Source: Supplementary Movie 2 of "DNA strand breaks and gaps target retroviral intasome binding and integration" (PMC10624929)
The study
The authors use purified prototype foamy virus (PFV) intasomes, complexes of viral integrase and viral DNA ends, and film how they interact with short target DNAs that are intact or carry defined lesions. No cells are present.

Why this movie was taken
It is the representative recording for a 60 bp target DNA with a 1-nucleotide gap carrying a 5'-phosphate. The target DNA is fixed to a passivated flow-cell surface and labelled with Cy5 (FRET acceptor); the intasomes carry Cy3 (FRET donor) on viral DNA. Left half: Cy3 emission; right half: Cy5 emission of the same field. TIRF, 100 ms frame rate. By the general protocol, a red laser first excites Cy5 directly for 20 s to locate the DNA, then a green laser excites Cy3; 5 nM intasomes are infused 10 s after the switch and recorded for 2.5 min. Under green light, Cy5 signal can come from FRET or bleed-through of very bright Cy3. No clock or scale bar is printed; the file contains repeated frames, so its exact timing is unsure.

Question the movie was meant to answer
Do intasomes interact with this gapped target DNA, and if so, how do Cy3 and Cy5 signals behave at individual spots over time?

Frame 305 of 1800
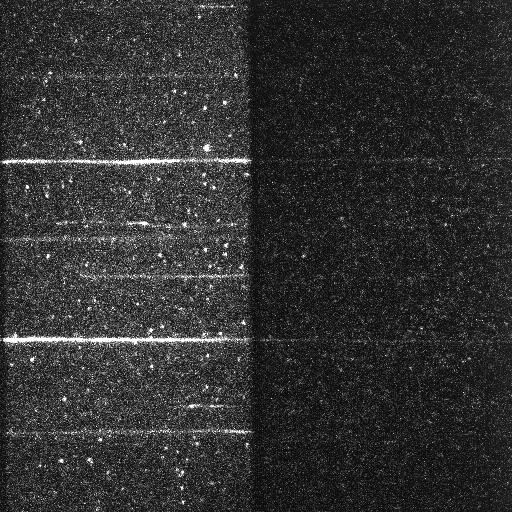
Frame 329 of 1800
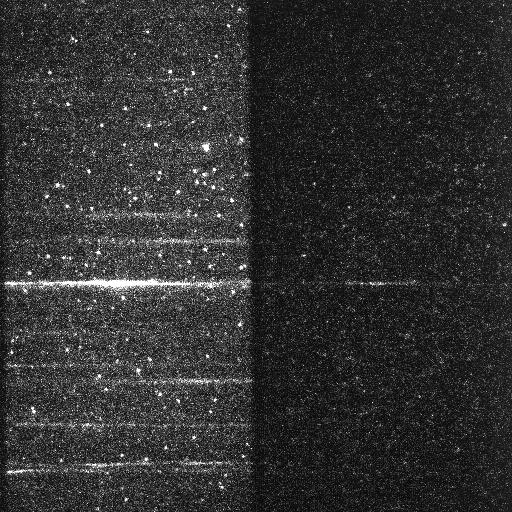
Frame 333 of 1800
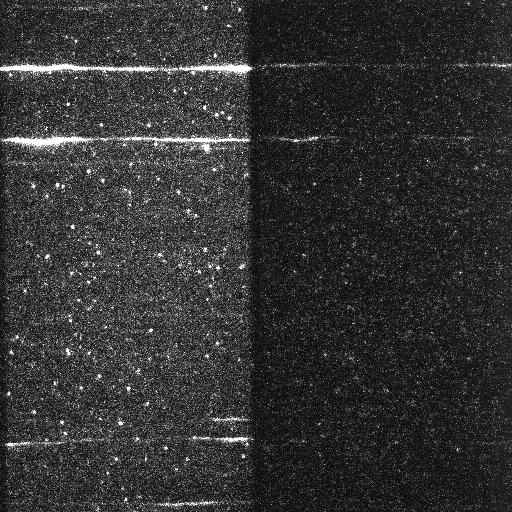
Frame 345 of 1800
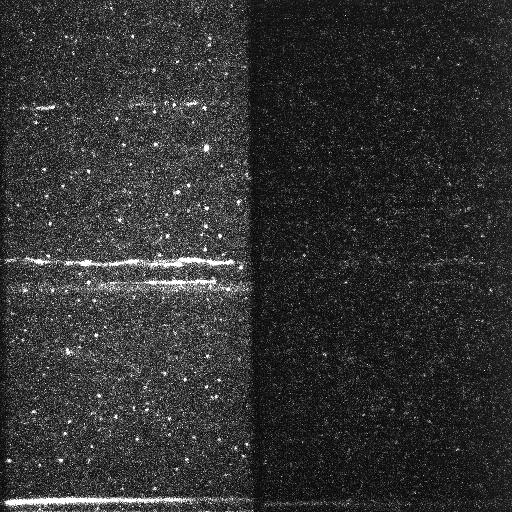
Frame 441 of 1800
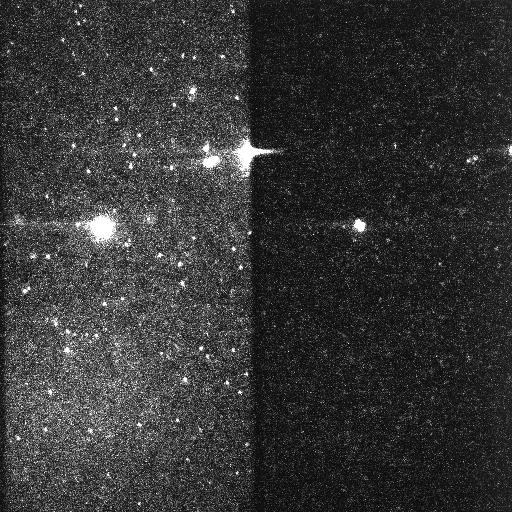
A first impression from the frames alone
Gapped DNA gains far more paired Cy3-Cy5 visits than intact DNA. Notes measured about 1,900 paired visits of 0.6 s or longer on roughly a thousand targets, against about 190 at displaced positions. The same measurement on the companion intact-duplex movie gave about 40 on about 800 targets. Surface-stuck Cy3 was similarly common in both, so intasome supply alone does not easily explain the gap. Inference: the missing nucleotide probably acts as a hinge or recognisable defect that holds intasomes near the acceptor long enough to be seen. On intact DNA, intasomes could bind equally often but spread along the duplex or stay too briefly to give FRET, so the difference may lie in position or lifetime rather than arrival.

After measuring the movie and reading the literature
Viral integration machines favour DNA with a gap
Fluorescent viral integration complexes visited 805 of 852 DNA molecules missing one nucleotide but only 77 of 976 intact ones; this is the main result the source paper already reports.

The cause cannot be tested here: there is one movie per substrate, no movie with the gap moved, and arrival cannot be separated from lifetime. What can be tested is whether Cy3 intasomes visit Cy5 DNA lacking one nucleotide more than intact DNA. They do.

I located DNA under red light, mapped it onto the Cy3 half, and followed both colours after infusion, masking large aggregates. At least one paired Cy3-Cy5 visit occurs on 805 of 852 gapped molecules and 77 of 976 intact ones; visits of two or more kept frames occur on 671 and 11. Long paired visits number 1,668 against 28, falling to about 65 and one when Cy5 is shifted in time. Sites without DNA show almost none. So it is neither chance nor bleed-through, and the first reader's observation stands.

The interpretation splits. That gapped DNA holds intasomes near the acceptor is supported. The suggestion that intact DNA is occupied as much, but at the wrong place, is not: 60 bp is smaller than the optical spot, so those intasomes would still appear as Cy3 on the DNA. Mean Cy3 gained is 0.05 (95% CI -0.30 to 0.39) for duplex and 3.13 (2.57 to 3.66) for gap. Visits injected into duplex traces at 5-12% of the gap rate are recovered. Against a perfect null, a low threshold gives a small duplex excess (3.53 against 2.87 starts per site), but a similar difference precedes infusion. Equal arrivals with stays under about 0.1 s remain possible (inference). Supply was not equal: Cy3 landings away from DNA are two- to threefold higher in the gap movie. That cannot make a 70-100 fold contrast but may inflate it. A hinge is untested.

All this is the paper's headline. Figure 1 plots 46 events on 552 duplex and 3,027 on 540 gapped molecules, citing these movies. The paper also compares nicks and gaps with and without 5'-phosphate, blocks the DNA end, moves Cy5 across the gap and maps integration by gel, with experiments done at least twice. Mismatch and +T controls argue against flexibility or bend alone; the authors propose the broken backbone as a binding sink. I found no stepwise gap walk. The related Mu transpososome prefers flexible mismatched targets, so the hinge idea is not new.

Verdict: real in the pixels, nearly absent in the control, already reported. The only addition is a one-movie limit on Cy3 occupancy of intact DNA. The supplementary figures were not available.

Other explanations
1. Intasomes occupy intact DNA equally but away from Cy5. For: PFV intasomes slide on long duplex; small low-threshold Cy3 excess on duplex. Against: a 60 bp DNA (~20 nm) is below the diffraction limit, so they would still show as Cy3 on the DNA. No excess at threshold 50, and mean gain 0.05 against 3.13. Positive control: adding gap-movie visit brightness to duplex traces at 5% of the gap rate raises starts from 0.61 to 0.92 per DNA (0.86 at 0.7 brightness), close to or above the CI limit of +0.25, so similar visits at 5-12% or more of the gap rate would have been seen. About 3%.
2. Equal arrivals, very short stays on duplex. Not excluded: the mean-intensity upper limit is about 12% of gap occupancy, so equal arrivals would require mean stays under about 0.1 s (inference from the paper's ~0.5 s gap dwell). About 45% that lifetime is a major part. Arrival rate and lifetime cannot be separated here.
3. More free intasome in the gap movie. For: Cy3 landings are 2.1-fold higher at DNA-free sites and 3.3-fold at displaced sites; referees raised variable concentration. Against: 70-100 fold contrast locked to DNA. About 2% as main cause, but the ratio may be inflated 2-3 fold.
4. Bleed-through or aggregates. Against: masked; 0.002 long paired visits per DNA-free site. About 1% for the gap movie. Some of the duplex movie's few visits may be pseudo-FRET (apparent ratio 0.055).
5. Mis-registration hides duplex visits. Against: two independent aggregate maps nearly agree; duplex Cy5 spikes trigger a Cy3 peak at (0,1) px. About 2%.

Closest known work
PMC10624929 (opened): same movies, same comparison, same finding, with more substrates. It is the nearest paper and is the result itself; nothing of the main claim is left as new.
PMC4848512 (passages opened): PFV intasomes slide on long duplex, lifetime 2.1 s at 100 mM NaCl; no gapped targets in the passages read.
PMC13020977 (passages opened, 2026): restates that PFV intasomes bind breaks and gaps, citing the source; own work on MMTV.
PMC5357137 (passages opened): Mu transpososome binds flexible targets (G:G mismatch, DMSO) over ten-fold better; a mismatch in a related enzyme, not a gap.
PMC4106905 (not opened): base excision repair affects HIV integration site preference.
Left as new: only the Cy3-only limit on intact DNA, a small sharpening from one movie.

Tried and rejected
Position-only explanation (with an injected-visit positive control). Supply as main cause (it may inflate the ratio 2-3 fold). Bleed-through. Chance pairing (time shift). Mis-registration in the control. Drift and duplicate frames. The mean-intensity test in a check returned NaN and was rerun with a corrected mask. The aggregate-based map was off by about 1.3 px vertically; it was refined on gap-movie visits and applied to both movies, which could favour the gap movie, but control registration was within 1 px. Not run because impossible here: replicate slides, gap moved relative to Cy5, arrival rate apart from lifetime.

